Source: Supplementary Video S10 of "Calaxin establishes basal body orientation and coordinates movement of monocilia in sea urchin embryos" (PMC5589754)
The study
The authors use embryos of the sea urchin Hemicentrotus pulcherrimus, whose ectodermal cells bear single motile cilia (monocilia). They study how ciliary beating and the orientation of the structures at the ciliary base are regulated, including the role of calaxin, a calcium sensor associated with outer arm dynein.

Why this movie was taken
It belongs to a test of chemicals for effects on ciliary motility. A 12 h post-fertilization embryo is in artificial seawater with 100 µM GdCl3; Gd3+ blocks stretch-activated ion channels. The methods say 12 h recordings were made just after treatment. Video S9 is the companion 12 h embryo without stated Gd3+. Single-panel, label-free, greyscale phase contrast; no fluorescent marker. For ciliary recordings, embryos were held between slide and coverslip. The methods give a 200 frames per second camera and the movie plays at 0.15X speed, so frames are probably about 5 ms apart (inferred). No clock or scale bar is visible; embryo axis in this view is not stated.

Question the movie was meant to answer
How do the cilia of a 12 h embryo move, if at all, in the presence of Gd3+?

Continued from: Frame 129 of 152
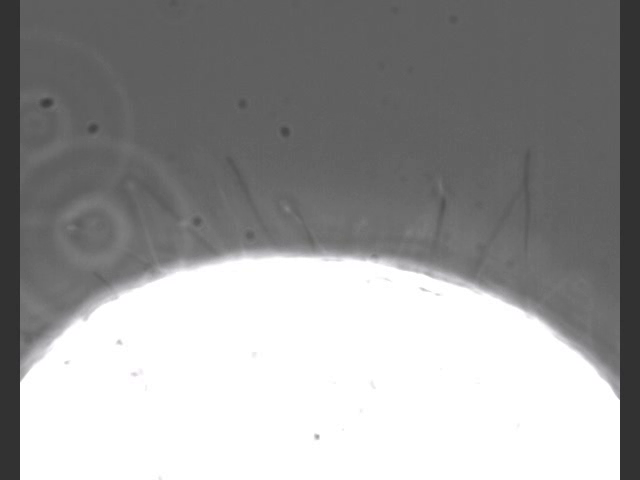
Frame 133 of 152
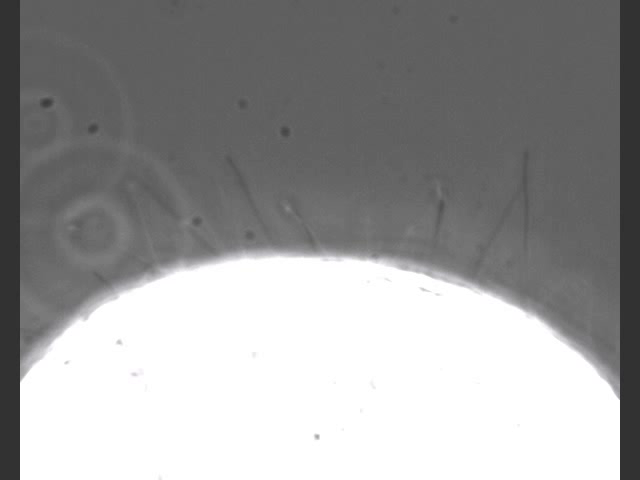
The out-of-focus cilium passes through another turn and starts its return stroke. Its faint tip nearly stops on the short leaning cilium's side for about 10 ms and creeps back. In the last frame it is a thin, upright streak reaching down toward the surface and displaced toward the kinked cilium, the same order as in earlier cycles. This turn follows the last by probably about 65 to 70 ms, shorter than the gap before it, so cycle length varies while dyneins still switch sides under Gd3+.

The second patch lies against the shaft of the kinked cilium while the first tip is at its turn, then fades within probably 10 to 15 ms, leaving the stationary spot as it was. Two movers and one resting tip are therefore present here. The second mover is probably another out-of-focus cilium, but without a clear shaft a particle in local flow remains possible.

The kinked and crossed cilia remain at rest, now for probably about 660 ms.

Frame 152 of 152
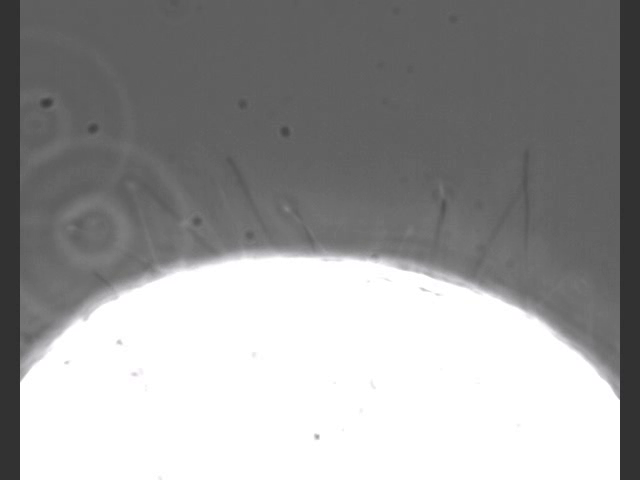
The out-of-focus cilium runs through one more beat cycle before the movie ends. Its upright streak is lost within probably 15 ms, and its tip is faint or unseen for roughly the next 15 ms. It then returns as a slanted shaft, moves toward the short leaning cilium over about 20 to 25 ms, turns, and swings back as an upright streak before fading. This turn comes probably 60 to 65 ms after the last. Ten turns are visible in all, 60 to 90 ms apart, or about 13 beats per second without progressive slowing. The second patch also returns briefly above the stationary spot as the beater starts its stroke.

The crossed, kinked and leaning cilia keep their poses, now for probably about 755 ms, or some ten of their neighbour's cycles. In this view, the cilia in focus are at rest under Gd3+, while at least one other axoneme very probably still cycles its dyneins. Gd3+-sensitive channels then seem not to be needed for every beat, but whether Gd3+ changes how many cilia beat requires the untreated companion.

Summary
Each ectodermal cell of this 12 h embryo normally carries one motile cilium. In a beating cilium, dyneins on opposite sides of the axoneme take turns sliding the doublet microtubules, and basal anchoring turns that sliding into bending. Here, in Gd3+, the cilia in focus kept their poses for the whole movie, probably about 755 ms: the crossed pair, the long leaning cilium and the kinked one carried no travelling bend. Their dyneins were either inactive or balanced. The kinked cilium tilted by about 6° toward the crossed pair without a stroke.

One out-of-focus cilium, between the short leaning cilium and the kinked one, very probably beat throughout. Its tip turned ten times near the leaning cilium, 60 to 90 ms apart (about 13 beats per second), with a slanted shaft on many strokes toward it and an upright shaft on the way back, clear from about 130 ms onward. The rhythm varied but did not slow. A second patch beside the kinked cilium moved less regularly and is probably another out-of-focus cilium.

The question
In Gd3+, the cilia in focus were essentially still: frames 1, 33, 67, 110 and 152 show the same poses, with only slight sway. At least one out-of-focus cilium was very probably beating; the clearest shafts are around frames 21–27, 35–39, 49–54, 67–73, 84–90, 97–103, 120, 133 and 139–147. The second mover is clearest around frames 31–35, 47–51, 60–66, 72–80, 110–115 and 128–131. So Gd3+ did not stop all motility. In the companion without stated Gd3+ (S9), cilia sweep through large bends along much of the visible edge, at roughly 14 beats per second, and the ectoderm drifts. The contrast fits fewer beating cilia in Gd3+, with little change in rate for the one that can be timed. It is one embryo of each, under a second long, so differences between embryos, mounting or a pause could also explain it.

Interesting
First, resting cilia and a probable beater share one patch of ectoderm, whereas S9 shows widespread beating. Gd3+ may raise the chance that a cilium stays at rest without altering the beat itself, or this embryo may have been less active beforehand. I am confident of the rest and of the beater, less so of the cause. Filming the same embryo before, during and after Gd3+, with Ca2+ imaging, would separate these.

Second, resting cilia lean in different directions and two cross. Their basal bodies may not yet share an orientation, or their axonemes may have stopped at different points in the beat. The varied poses are clear; the cause is a guess, since projection adds spread. Basal foot staining in the same cells, compared with older embryos, would test it.

Third, the resting cilia are not perfectly still. The upright crossed cilium and the short leaning one sway by about 1% of a cilium's length or less, at close to the beater's rate, while specks fixed in the field do not move. Flow from the beater probably rocks them passively, which would show that they are mechanically stirred yet do not start to beat. The kinked cilium's tilt grows toward its tip, so it probably pivots or bends near its base; flow, embryo drift or weak motor activity could cause it. Tracking shafts and bases against tracer beads, then repeating with dynein inhibited, would distinguish these.

